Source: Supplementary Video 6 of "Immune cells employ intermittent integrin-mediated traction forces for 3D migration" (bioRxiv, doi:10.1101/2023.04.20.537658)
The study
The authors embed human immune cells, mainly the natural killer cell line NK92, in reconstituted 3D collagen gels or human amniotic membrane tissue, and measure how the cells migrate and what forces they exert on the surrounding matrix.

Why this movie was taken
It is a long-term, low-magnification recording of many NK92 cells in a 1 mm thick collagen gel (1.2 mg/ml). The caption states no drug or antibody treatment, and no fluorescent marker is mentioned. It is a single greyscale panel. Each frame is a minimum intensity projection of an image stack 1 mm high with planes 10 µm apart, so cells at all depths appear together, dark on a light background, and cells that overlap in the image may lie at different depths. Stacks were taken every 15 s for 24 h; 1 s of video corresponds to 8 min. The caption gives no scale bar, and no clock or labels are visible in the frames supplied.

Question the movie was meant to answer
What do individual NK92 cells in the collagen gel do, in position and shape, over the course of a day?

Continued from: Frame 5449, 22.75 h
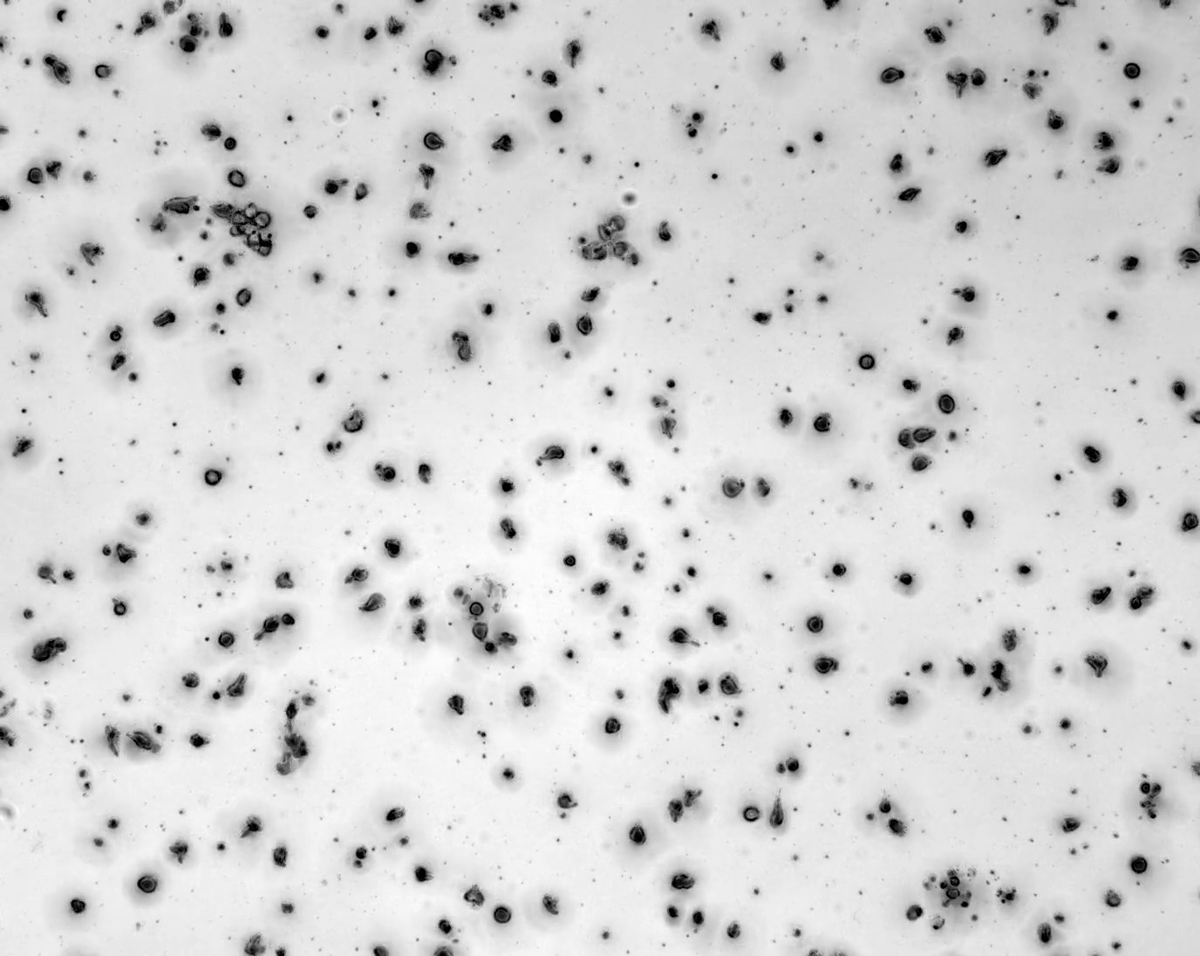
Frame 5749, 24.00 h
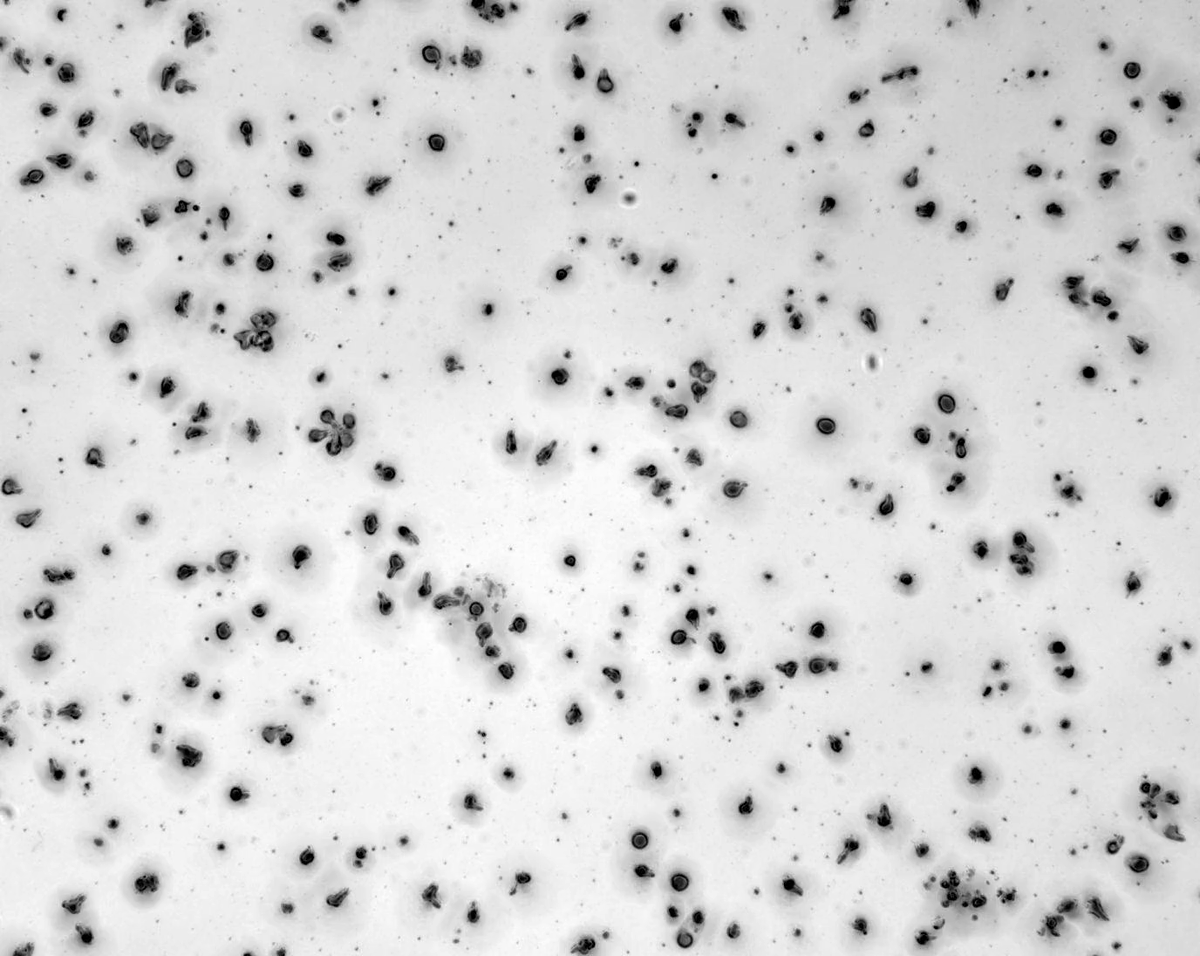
The pale-centred NK92 groups end the day still cohesive but losing members. The larger group comes down until 23.16 h, shifts left and opens into arms by 23.37 h, then turns back to the right. It has fallen from about nine cells to probably four or five by 24.00 h, though stacking could hide some. The rosette keeps about five or six cells as it slows and finally heads downward. Its cells splay like petals at 23.58 and 24.00 h, with rounded ends outward and narrow ends meeting centrally. This suggests that they adhere mainly by their rears while their fronts pull apart, which could explain the slow, reversing travel.

The ring-like cell I said had stopped has left its place by 22.96 h, so that was probably only a pause. Division also goes on: near the right edge, a two-lobed form separates into two cells by 23.1 h, and a fixed round cell in the lower left begins to pinch into two lobes at 23.9 h. By contrast, the upper-middle round cell and the giant remnant's inner body remain fixed.

After 24 h, single cells are still reshaping, dividing and exchanging neighbours: motility persists alongside long-lived immobility, and killing remains undemonstrated.

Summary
NK92 cells crossed the collagen gel individually throughout the 24 h, repeatedly switching between round, bent and tapered shapes. This fits amoeboid migration, which in other lymphocytes is driven by actin protrusion and myosin contraction; neither was imaged here. In any half hour about 60–70% of the bodies that could be followed moved more than a cell width, with typical net progress of about three widths, and this did not decline over the day. Small bodies stayed fixed as landmarks and the movers shared no direction, so bulk gel movement cannot explain the travel.

The cells also divided. At least two dozen round, stationary cells pinched into two lobes in place and gave rise to two smaller cells, usually 15–35 min later, most of which then migrated. The number of dark bodies in view rose by about a quarter in the first 13 h and then levelled off.

Most gatherings dispersed quickly, but pale-centred groups travelled together from about 8.5 h, and others persisted from 18.6 h to the end. A few cells kept long processes, probably rears slow to detach.

One giant cell reshaped vigorously and moved about six NK92 widths, mostly in the first 5 h. It rounded up abruptly at 14.1 h, was then entered or overlain by smaller cells, and became a pale, patchy remnant around a fixed inner body. A round cell fragmented at 14.2–14.5 h and another large cell at 20.7–21.0 h.

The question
Many individual NK92 cells migrate for the whole day, changing shape and direction and meeting neighbours briefly. Others round up and stop, and these differ: some divide and resume migration, one near 3–4 h polarised and left without dividing, some die, and a few stay in place for most of the day. The movie answers the question well for the population and partly for single cells. Tracks of half an hour or more are readable, but crowding and depth projection prevent reliable daylong identities. Traction cannot be judged because fibre displacement is not visible. The original 15 s stacks could support 3D tracking.

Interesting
Division within the gel means that roundness and arrest are often mitotic rather than a failure to polarise. NK-92 cells are reported to double in less than 30 h [PMC12191011], so frequent division is expected. I am confident of the splitting in place, less so of the rate, since cells also enter and leave the field. A chromatin marker would settle it.

Pale-centred cells form lasting groups, including the petal-like rosette at 24.00 h. Some daughters of pale cells stay together after division, at 9.9 and 18.1 h, so sister cells may seed groups. They may adhere by their rears, or share a boundary layer where confinement is weaker. I am fairly confident of cohesion, but not of its cause. Depth-resolved tracking, tracer beads to exclude flow, and blocking adhesion molecules such as LFA-1 would test this.

The giant cell's rounding came within half an hour after an attached NK92 cell left it, and before the next cell moved onto it. NK attack or spontaneous death, followed by cells exploring the remnant, would both fit. Its decline is well supported; killing is not. Viability dye, a caspase reporter and granule labelling would establish the order of events, whether the inner body is a cell inside it, and whether the two fragmenting cells were apoptotic.

A few round cells stay fixed for many hours without dividing. They may be quiescent, trapped or dying; viability and cell-cycle reporters and local matrix imaging would separate these.

